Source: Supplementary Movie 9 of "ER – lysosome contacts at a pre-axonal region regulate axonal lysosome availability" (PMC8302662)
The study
The authors use cultured rat hippocampal neurons to ask how the shape and proteins of the endoplasmic reticulum (ER) relate to the size, movement and distribution of late endosomes/lysosomes. They knock down ER proteins with shRNAs and film lysosomes in living cells.

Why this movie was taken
It belongs to the tests of P180, an ER protein with a microtubule-binding and a kinesin-1-binding domain. It shows one live day-7 neuron with P180 knocked down; there is no control cell in the movie. Left: merge of LAMP1-GFP (late endosomes and lysosomes, shown magenta), neurofascin antibody added live (NF, marks the axon initial segment, AIS; green) and a fluorescent fill showing cell shape (grey to black). Right: LAMP1 alone, dark on white. Dashed boxes mark the pre-axonal region (orange) and the AIS (green). Scale bar 5 µm. No clock is printed; related recordings ran 300 s at one frame per second, which the frame count fits. The left panel may be a still image.

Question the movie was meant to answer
In a neuron lacking P180, what do LAMP1-labelled organelles look like, where are they, and how do they move in the pre-axonal region and AIS?

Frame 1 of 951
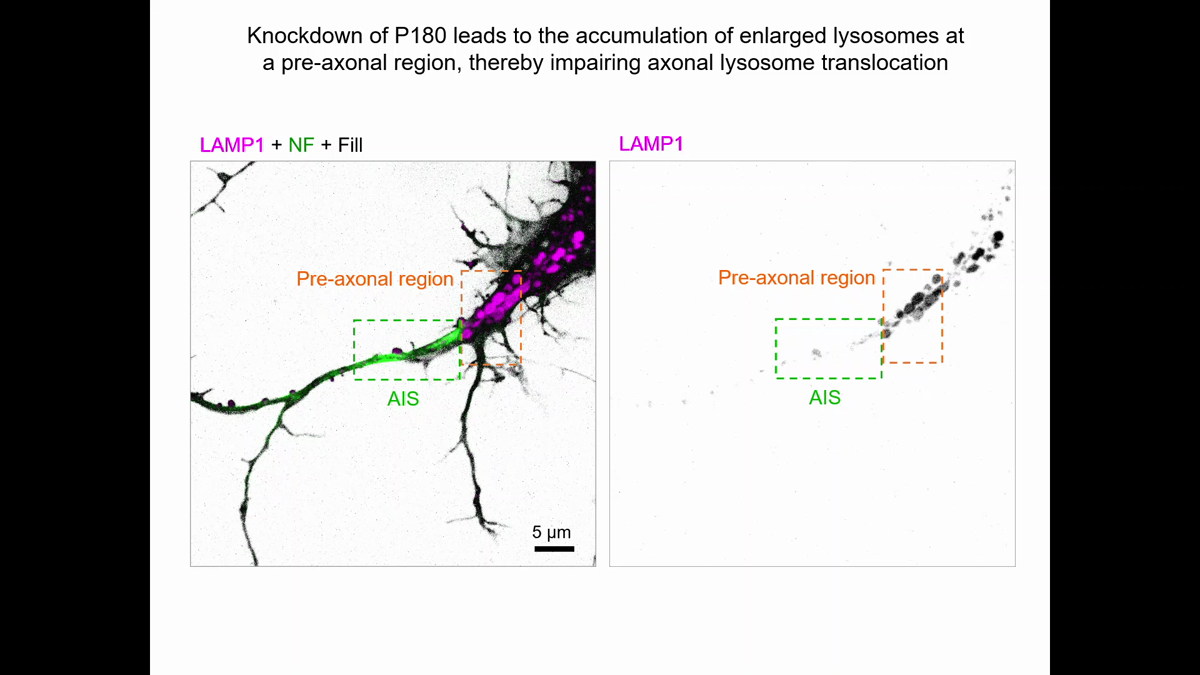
This neuron's late endosomes and lysosomes, the degradative compartments marked by LAMP1, crowd where the cell body narrows toward the axon. Neurofascin identifies the axon initial segment (AIS) just beyond, while a neighbouring process without evident neurofascin is probably a dendrite. In other work, kinesin-1 carries lysosomes outward along axonal microtubules and dynein returns them. Contacts with ER tubules also promote lysosome fission, yielding organelles small enough to enter a thin axon. P180, which binds both microtubules and kinesin-1, could link these steps in the pre-axonal region; the knockdown tests whether losing it alters lysosome size and passage.

At the start, the pre-axonal region holds a tight file of rounded LAMP1 organelles, several about 1–1.5 µm across, large for neuronal lysosomes. More large ones sit toward the soma. The AIS contains only a faint thread near its entrance and a weak patch farther along, with a few small puncta beyond, so the axon is sparsely supplied but not empty. This gradient fits impaired fission or entry, but one frame cannot separate blocked export from efficient return. LAMP1 overexpression could also contribute to enlargement, and touching organelles may look like one. Without a control cell here, P180's role cannot be judged from this image alone; motion comes next.

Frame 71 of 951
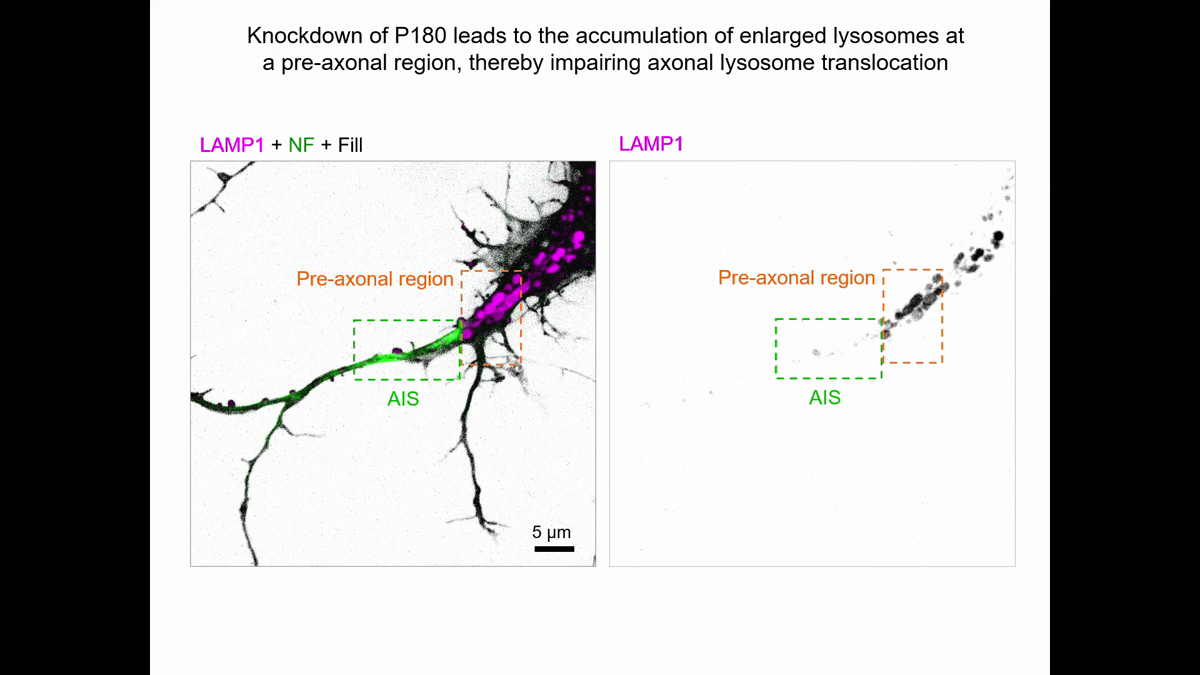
Over roughly the first 19 s, the large LAMP1 organelles stay parked in the pre-axonal region. They shift against one another by only a few tenths of a micrometre, and none crosses into the AIS. Outbound lysosomes in other work average about 1.5 µm/s in the proximal axon of rat hippocampal neurons (PMC7478246), so these organelles are not making sustained runs. They may be tethered, held by opposing motors or crowded against their neighbours. Two of them press closer together, but contact alone does not show fusion, and no clear fission is visible.

Small carriers behave differently. In the first 5 s or so, a faint one moves about 3.5 µm through the outer AIS toward the soma and stops against the weak patch, at a speed that fits dynein. From about 14 s, a faint carrier leaves the patch in the opposite direction, covering about 2 µm by the end. The thin LAMP1 material at the AIS entrance breaks up and partly reappears, with no direction I can follow. The patch itself and two puncta farther along the axon barely move. So motors still work in the AIS in both directions, and mobility seems to depend on organelle size, though whether P180 loss causes this needs a control.

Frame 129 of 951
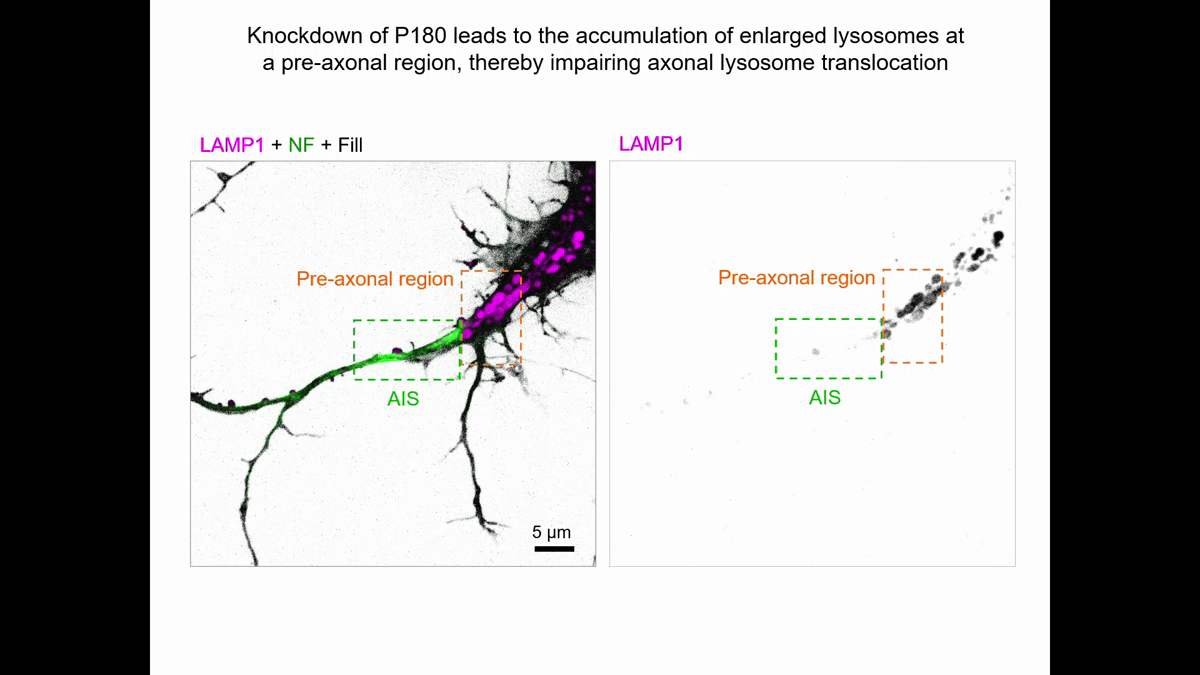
The neuron keeps separating its LAMP1 organelles into a stalled large pool and a mobile faint one. Over these roughly 19 s, the large organelles in the pre-axonal region hold their order and jostle by only a few tenths of a micrometre. This looks more like tethering or crowding than slow progress, though balanced kinesin and dynein pulling would look similar. Closer to the soma, one rounded organelle becomes irregular and drawn out, perhaps through tubulation or a change of focus; no fission is resolved.

Meanwhile, faint carriers move both ways in the AIS, slowly. The one that left the pale patch creeps another 1–2 µm outward and fades near the distal end of the AIS by about 30 s. On the soma side of the patch, another drifts about 1.5 µm inward in the first few seconds. Both run at about 0.3 µm/s or less, below typical motor runs, so they are probably pausing often or being pulled by opposing motors. Near the end, a further speck settles about 1.5 µm beyond the patch. The pale patch stays put in a small side bulge of the axon, so it may be held off the main microtubule track, suggesting that size may not be the only factor limiting movement.

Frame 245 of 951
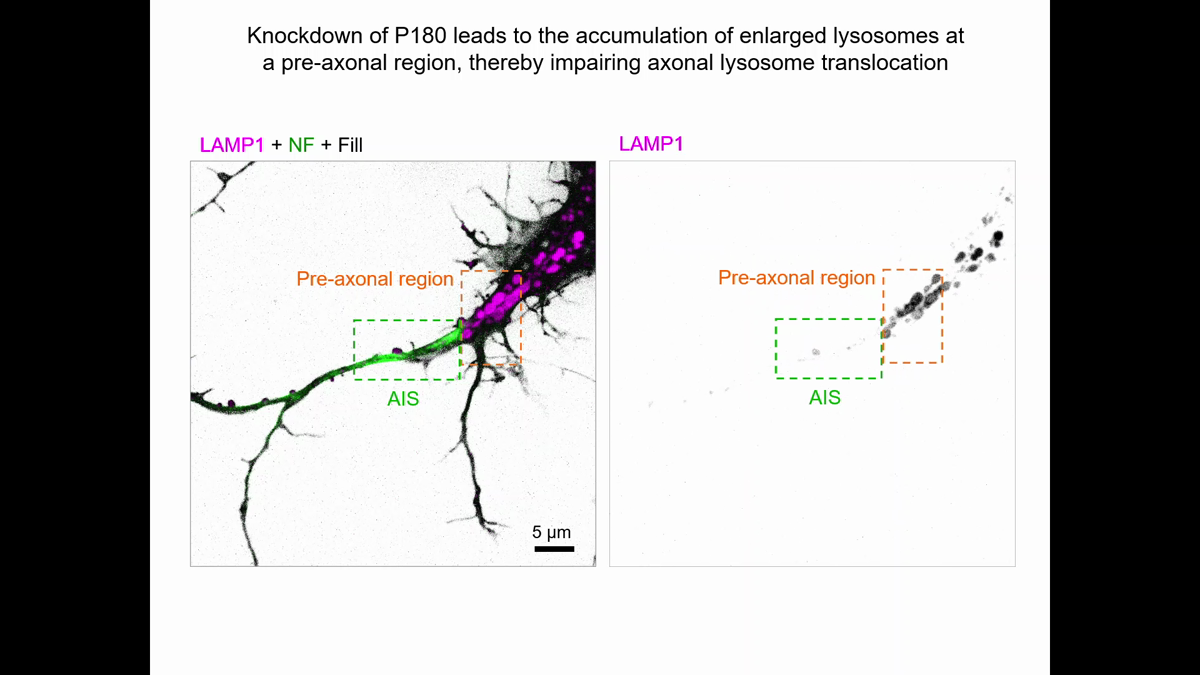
Dynein probably brings a LAMP1 carrier home from the distal axon while the large organelles stay parked. A faint carrier first seen about 30 µm beyond the AIS entrance creeps toward the soma, then runs from about 47 to 73 s at roughly 0.85 µm/s, passing a stationary axonal punctum and the pale AIS patch without stopping. It halts about 4.5 µm inside the AIS and stays there to the end of this roughly 39 s interval, appearing as a new punctum. So the AIS is open to inbound traffic, and this punctum came from the axon, not from the stalled pool.

The large LAMP1 organelles keep their order, and the one at the AIS threshold stays in place. Holding on for over a minute with only small jostling, they look more like a tethered or jammed pool than organelles pausing briefly between motor runs. Closer to the soma, the organelle that had become drawn out is compact and rounded again, so its change looks like reversible deformation or tilting. The pale AIS patch and the distal axonal puncta hardly move even as the carrier passes them, so small size alone does not guarantee transport; some organelles probably lack active motors or are anchored.

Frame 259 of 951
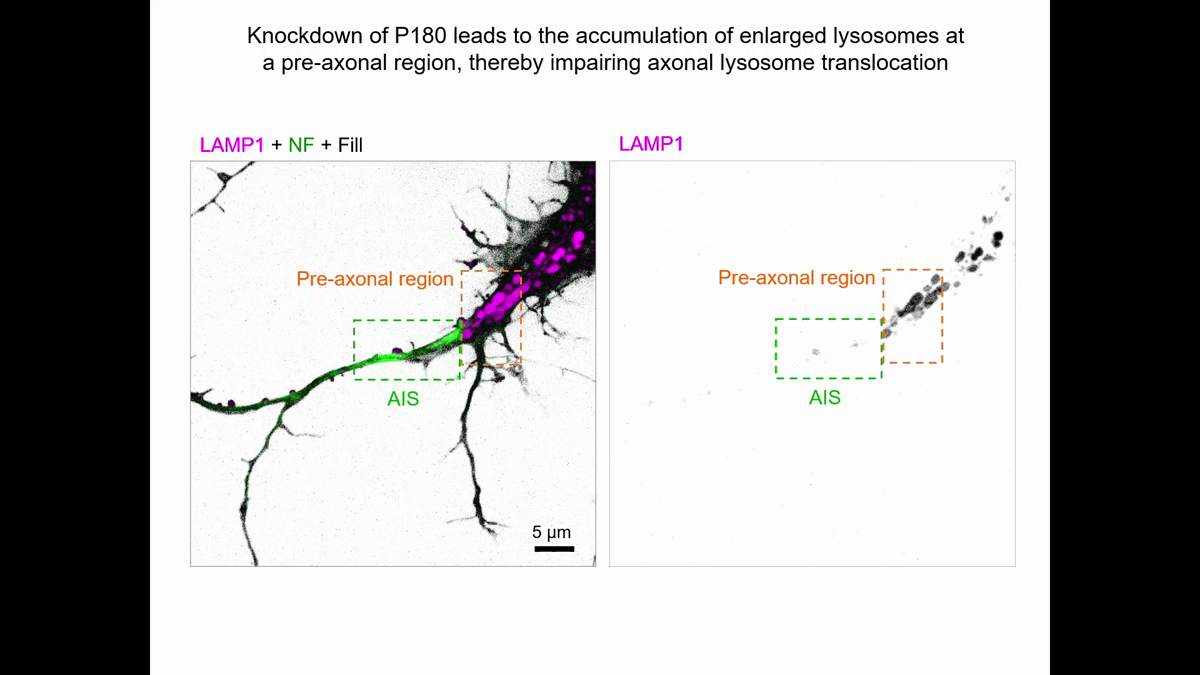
Over these roughly 5 s, the neuron still delivers none of its large LAMP1 organelles to the axon. They keep their order, and the one at the AIS threshold does not move, while motor-driven lysosomes in other work could cover several micrometres in that time. The row leading toward the AIS now looks more continuous, with a tapered front. Its members are probably pressing together or changing shape, because neither fusion nor a separating fragment can be resolved.

Inside the AIS, the carrier that had come in from the axon edges about 1 µm closer to the soma, its outline irregular as it goes. At roughly 0.2 µm/s this is well below its earlier run, as if its dynein were stepping against a tether, crowding or opposing kinesin. The fine trail from the AIS entrance disappears, as does a thin streak beside the pale patch. The pale patch and the most distal axonal punctum stay put, as expected of anchored organelles.

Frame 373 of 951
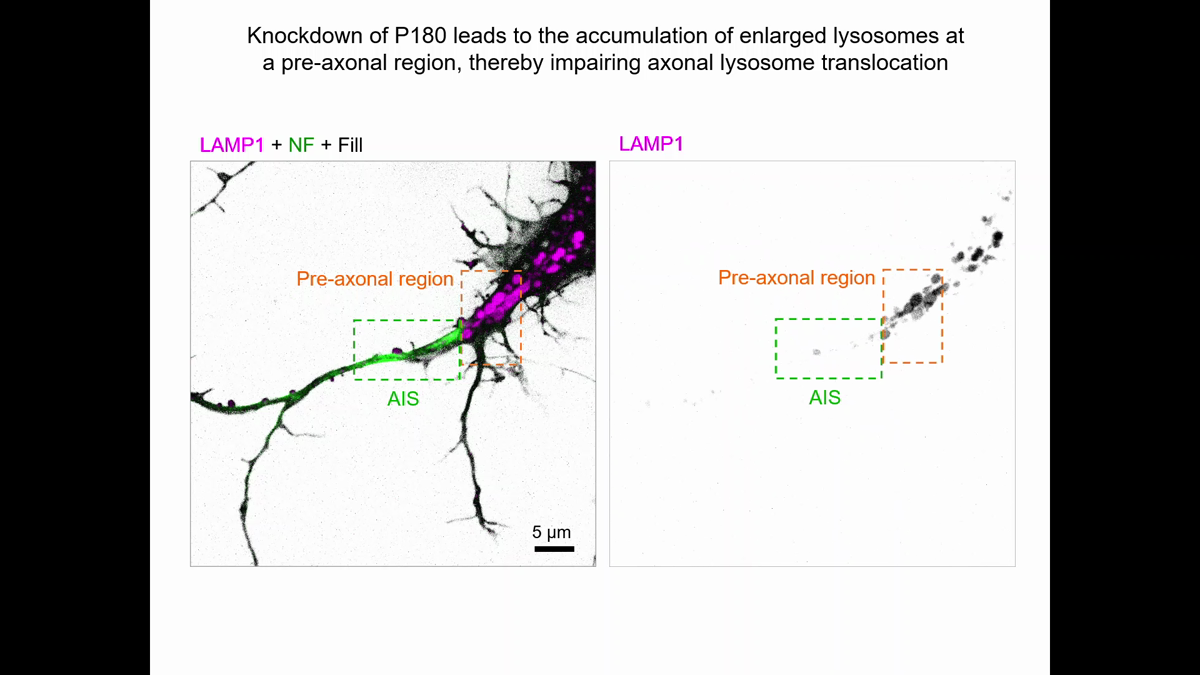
This neuron still keeps its large LAMP1 organelles out of the AIS: over roughly 38 s, the one at the threshold stays put and the row behind it only rearranges. The apparently continuous dark body in that row now reads as a rounded organelle beside paler neighbours, with a narrow tail toward the AIS. This supports the earlier view that separate organelles were pressing together rather than fusing. The tail may be a tubule or a file of small vesicles, and no piece is resolved pinching off.

The carrier returning from the axon slows almost to a halt just short of the soma. It wavers by about 1 µm, sits about 3 µm inside the AIS for some 15 s, then drifts to about 1.3 µm from the entrance, averaging less than 0.1 µm/s. Because it stays visible throughout, this is one organelle changing pace, perhaps as dynein competes with kinesin or with crowding near the stalled pool. Past it, a fainter speck makes a brief outward move of about 2 µm, and in the axon beyond the AIS another faint carrier runs about 5 µm toward the soma near the end. The pale AIS patch remains fixed, and weak puncta still dot the axon, so scarcity rather than absence persists.

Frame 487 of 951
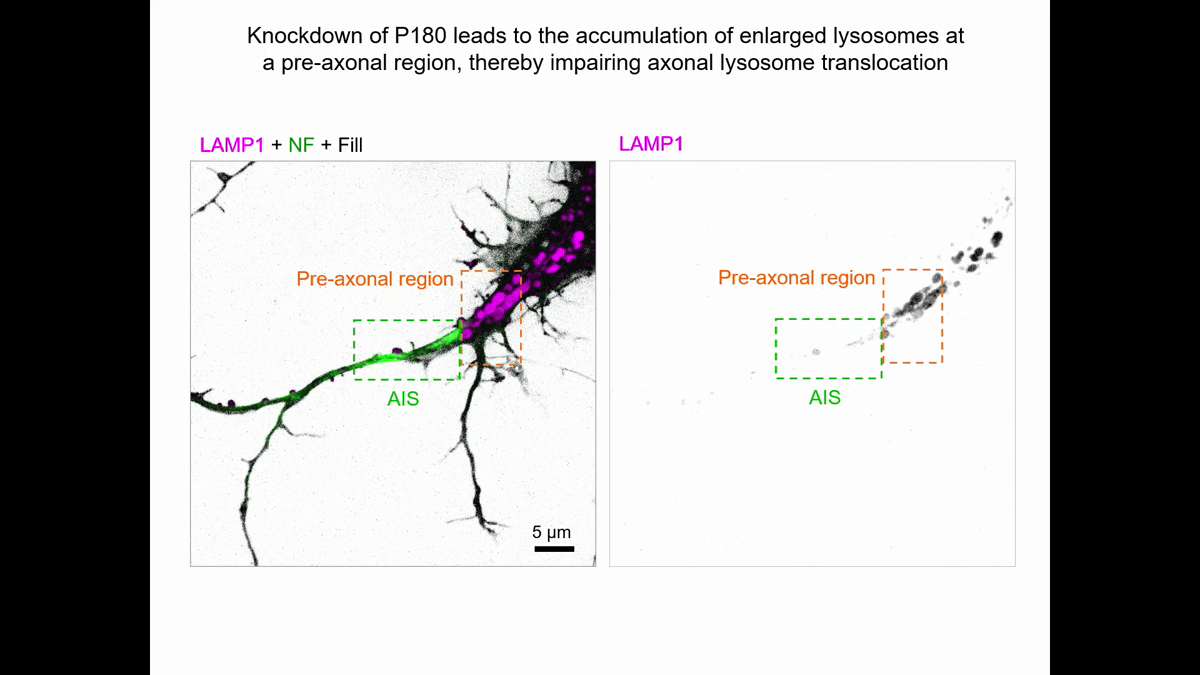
Dynein-type traffic continues through the axon: over this roughly 38 s interval one carrier completes its return and a second starts in. The slow carrier in the AIS reaches the entrance within the first 5 s and merges with the LAMP1 signal there, though fusion cannot be told from overlap. From about 14 s into the interval, a brighter carrier enters view more than 30 µm out in the axon and runs about 16 µm toward the soma, averaging about 0.65 µm/s with a short pause, and ends a few micrometres beyond the AIS.

The large LAMP1 organelles still do not leave the pre-axonal region, but their shapes change: two of the biggest now lie side by side, elongated along the axis leading to the axon. They are probably being squeezed or pulled along microtubules without net progress. In the soma, a large organelle and its smaller neighbour now form one smooth oval, which could be fusion or overlap. Near the AIS entrance, a beaded LAMP1 trail comes and goes and leaves a streak of about 4 µm. It may be a tubule or a file of vesicles, and it may be reaching outward, but its segments show no sustained run.

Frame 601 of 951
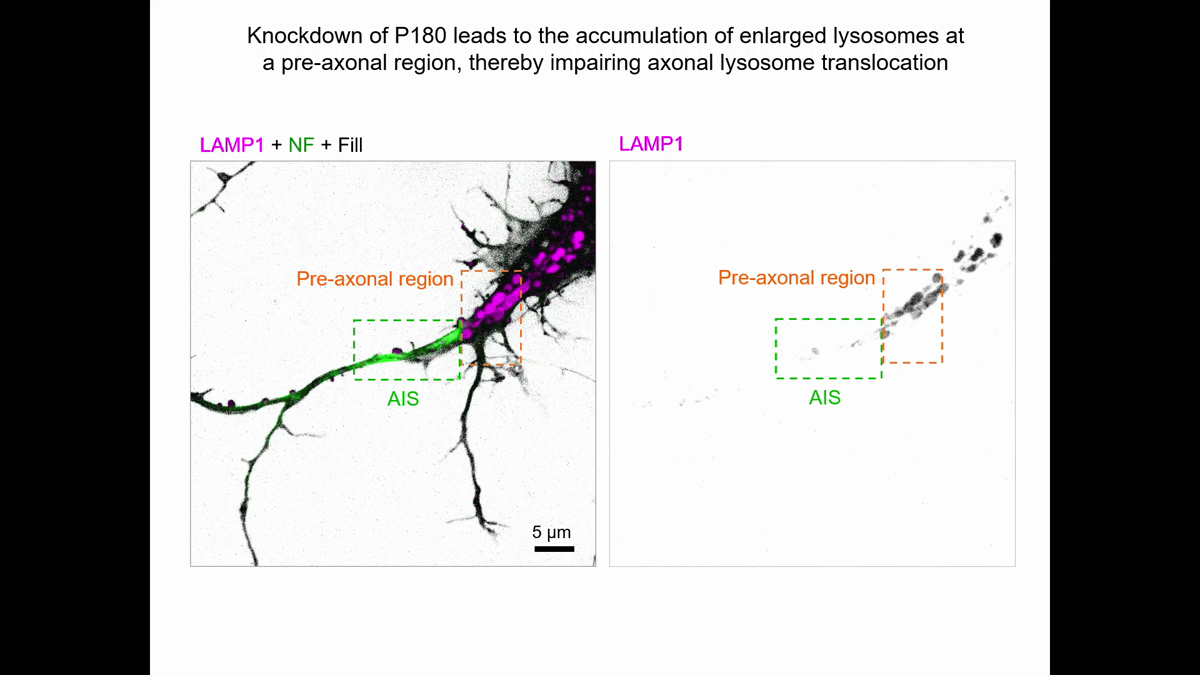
Dynein is probably hauling a LAMP1 carrier through the whole AIS, from the axon toward the soma. Over this roughly 38 s interval, the carrier that had been approaching from the distal axon enters the AIS and slows to a stop about 12 µm from its entrance, on the axonal side of the pale patch. It pauses there for about 15 s, then restarts in the same direction at roughly 0.65 µm/s, passes the patch and ends 4–5 µm from the entrance, where it reads as a new short cluster. The faint streak past the patch is therefore a returning organelle at rest and gives no evidence of export. The pause and restart suggest that its motors were held or opposed rather than lost. A faint axonal punctum just beyond the AIS also drifts inward. Nothing makes a comparably long outward run.

The large LAMP1 organelles remain trapped at the axon's entrance. The two elongated organelles still lie side by side, but the row toward the AIS looks more beaded and a paler member stands out more clearly. This favours crowded, deformable organelles over a fused mass. The large oval in the soma is again slightly lobed, so last interval's possible fusion was more likely overlap.

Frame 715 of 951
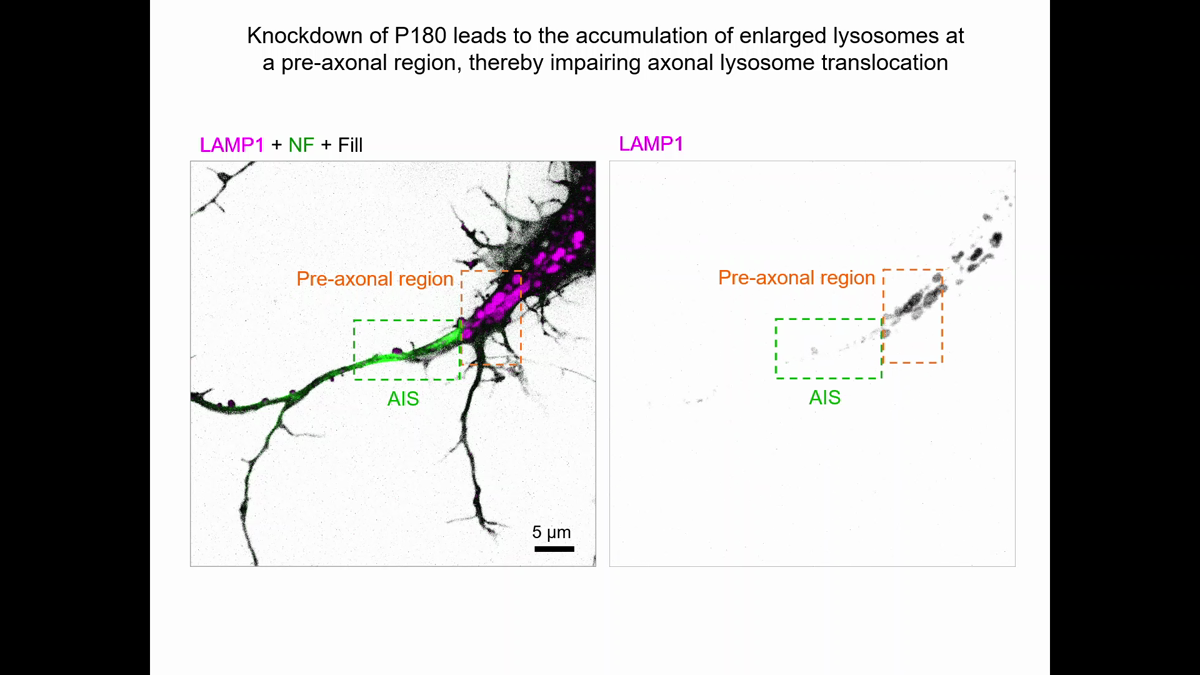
Returning carriers keep arriving in the AIS, and one inside it now moves both ways. Over this roughly 38 s interval, a thin carrier runs in from the distal axon at about 1.5 µm/s, passes the pale patch without stopping and reaches the AIS entrance within about 18 s. A cluster resting 4–5 µm from the entrance instead shifts outward, apparently as far as the patch. LAMP1 material then comes back toward the soma in shifting segments, ending about 4 µm from the entrance. If this is one organelle, it probably carries active kinesin as well as dynein, as known for lysosomes. These segments make up much of the beaded trail on the soma side of the patch, so the trail is at least partly return traffic rather than export from the stalled pool. Farther out, another carrier moves several micrometres inward and stops at a stationary axonal punctum.

The large LAMP1 organelles stay in the pre-axonal region. The threshold organelle stays put. Behind it, one of the two elongated organelles presses up against the smaller body ahead, so they now read as one spindle, displaced by less than a micrometre. Since similar pairs have come apart again, contact is likelier than fusion. The pale patch remains anchored.

